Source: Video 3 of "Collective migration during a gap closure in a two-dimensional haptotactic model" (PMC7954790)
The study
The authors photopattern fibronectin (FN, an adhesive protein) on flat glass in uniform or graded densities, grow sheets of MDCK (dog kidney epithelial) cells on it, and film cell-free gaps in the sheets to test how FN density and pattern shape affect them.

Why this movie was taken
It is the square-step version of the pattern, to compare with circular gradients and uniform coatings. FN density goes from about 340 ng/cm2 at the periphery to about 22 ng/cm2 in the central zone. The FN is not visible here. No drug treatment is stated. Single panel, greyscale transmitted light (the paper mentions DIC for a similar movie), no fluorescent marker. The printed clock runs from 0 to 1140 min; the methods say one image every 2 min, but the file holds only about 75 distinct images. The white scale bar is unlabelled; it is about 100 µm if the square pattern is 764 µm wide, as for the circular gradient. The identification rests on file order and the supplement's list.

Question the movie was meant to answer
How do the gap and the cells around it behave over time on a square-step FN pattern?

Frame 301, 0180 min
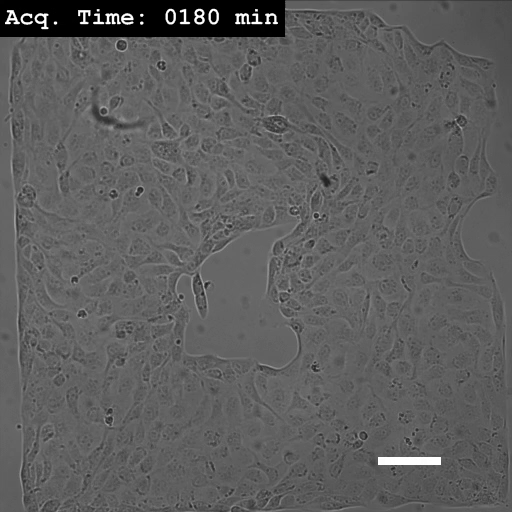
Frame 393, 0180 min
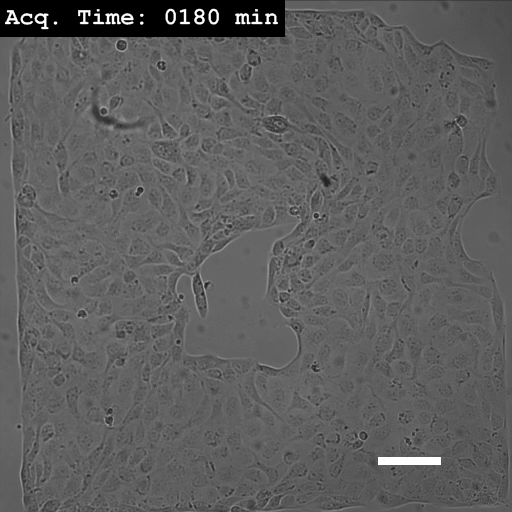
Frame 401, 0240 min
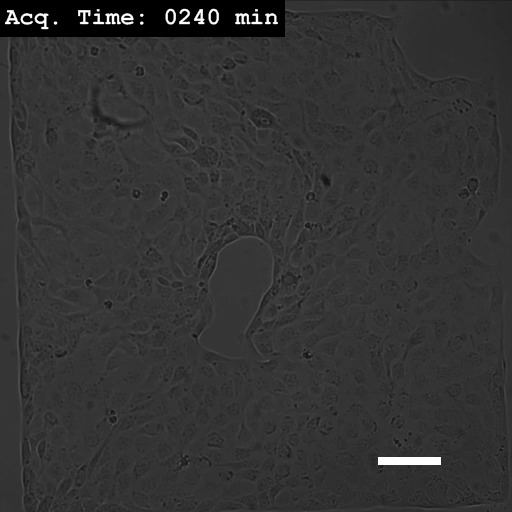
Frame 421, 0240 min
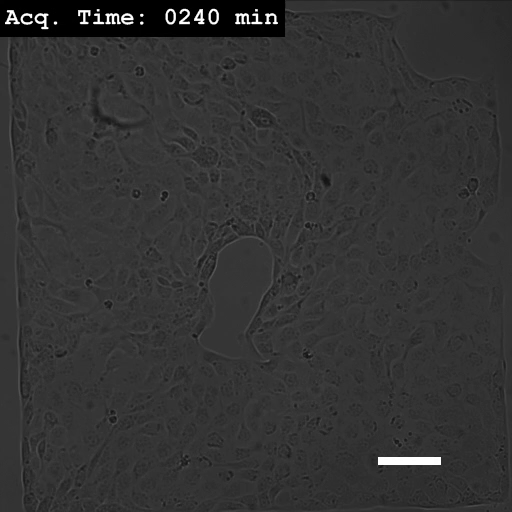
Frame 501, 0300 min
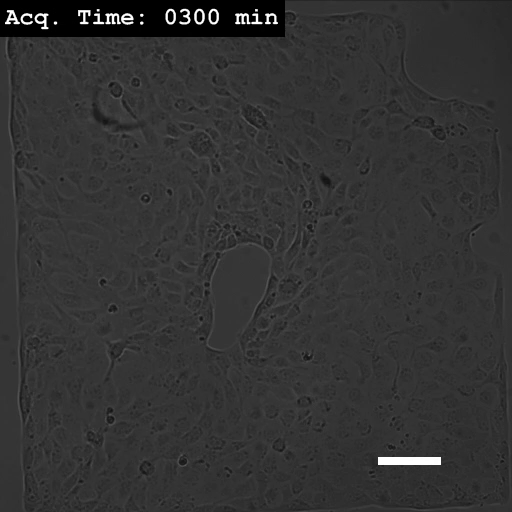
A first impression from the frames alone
One-interval burst of tissue movement at 180-240 min, coinciding with a step drop in image brightness. Frames: between 180 and 240 min the gap loses nearly half its area and the corner peels further. The left large granular cell is displaced by roughly 70 um, against about 10-25 um in the neighbouring hours. A pair of dark bodies riding on the tissue to its left moves roughly 35-40 um, against about 10-16 um. The separation of the two granular cells falls from about 180 to about 105 um. Fixed dirt marks stay in place, so the stage did not shift. The image darkens in this same interval and stays dark. Inference: the sheet may have made a real mechanical burst, for example when the anchors of the lower-right arc let go and stored tension was released across the tissue. Alternatively, acquisition was interrupted and more than an hour passed, or a disturbance such as handling or a medium or lamp change acted on the cells. The notes describe the fast closure but not the tissue-wide displacement or its coincidence with the brightness step. This matters because the fast-then-slow closure curve rests on this interval.

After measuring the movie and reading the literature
Sudden tissue jump may be missing recording time
In one film, between the hours marked 3 and 4, a cell sheet changes about as much as it normally does in two hours or more, just as the picture dims evenly; missing recording time is the likeliest reason, but the original file times needed to prove it are not available.

The deciding test, raw timestamps, cannot be run, and the supplementary figure of this experiment (S6G-H) could not be displayed. What follows concerns one interval in one movie.

The first reader's observation holds. Between the images stamped 180 and 240 min the gap loses 45% of its area, against 16-22% in the other hours from 60 to 360 min. Six of eight landmarks move clearly further than in either neighbouring hour, but only three, all upper left, at least double the larger neighbour; two of eight do not speed up. The large fixed dirt mark stays put.

The movie contains about 20 distinct images, one per stamped hour, so no spreading front can be resolved. I asked instead how long an ordinary interval must be to change the sheet this much. Similarity outside the gap is 0.522 over one hour, 0.473 over two and 0.459 over three; across the break it is 0.467, clearly below one hour and not distinguishable from two. It falls in all three regions, top, sides and bottom, and artificial dimming hardly affects it. Video 1's own 2-min clock reads ordinary hours here as roughly 70 min and the break as roughly 150. The ruler is weak beyond two hours: early pairs suggest about 2 h, a later pair 3 h or more.

A recoil from the lower-right arc should fade with distance. Instead distant regions lose their match equally, and cells refill a notch in the right edge, as migration would. Brightness falls by a near-constant 0.53-0.54, as an exposure, lamp or scaling change would do. I infer, at about 0.65, that recording stopped and restarted and that stamps assigned by image number hide the missing time.

Against this, motion was uneven, and similarity cannot separate faster movement from more time. A handling-induced speed-up (0.18) or a mechanical release (0.12) remains open. Landmarks are back to ordinary speed within the next hour. In Video 1, refocus, shift and dimming left most, not all, of the match (0.66-0.76 after alignment). In Video 2, 33 brightness steps made no difference.

Text passages and Figures 1, 2 and 4 report smooth time constants and no interruption. Non-linear closure is known over non-adherent gaps (PMC4309897). What remains is a warning: rates taken from this movie's printed clock around 180-240 min may be wrong. Whether the paper's averages are affected is untested.

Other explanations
1. A real sheet-wide speed-up after handling (medium, temperature, light). ~0.18. FOR: coincides with a probable operator-type change; would act in all 3 regions. AGAINST: landmark speeds are ordinary in the next hour; Video 1's refocus, shift and dimming left most of the match, though one movie with another kind of disturbance is a weak control. Not excluded; no test possible without timestamps.
2. A real mechanical release, such as the lower-right arc letting go. ~0.12. FOR: arc, gap and corner change in this interval; movement is uneven and largest at upper left. AGAINST: similarity loss is equal in 3 of 3 regions; the right edge re-advances; the lower-right body beside the arc moves only 24 um. A spreading front cannot be tested at hourly sampling. It could also occur within a longer interval.
3. Measurement artefact (drift, dimming, compression, misidentified cell). ~0.05. AGAINST: dirt fixed, dimming control small, gap and several bodies agree.

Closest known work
Nearest paper opened apart from the source: PMC4309897 (passages). Same: closure of gaps over poorly adhesive ground is highly non-linear, with a rapid later phase, occasional perimeter fluctuations and tension reaching into the surrounding tissue. Differs: HaCaT on non-adhesive gaps; MDCK did not close those gaps; no one-interval whole-sheet jump. What is left as new: only a probable clock fault in this one movie, not biology.
PMC7954790 (source, opened): same assay; no jump or pause described in passages read.
PMC11525174 (not opened, abstract only): monolayer rupture, a lead for the release rival.
One search for timing-gap artefacts found nothing relevant.

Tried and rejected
Not possible: raw timestamps, 2-min images, acquisition logs, Supplementary Figure S6. Template displacement fields: hourly images change too much and arrows contain many chance matches, so the median rise at the break (18 px against 7-10) is not quoted as speed. Corner-area masks: two versions disagree. Gap masks after ~600 min jump to tissue. Dimming as the cause of apparent movement: rejected. Video 1's similarity drop at 72-76 and 84-88 min as a second case: mostly stage shift and refocus, with an unexplained remainder.

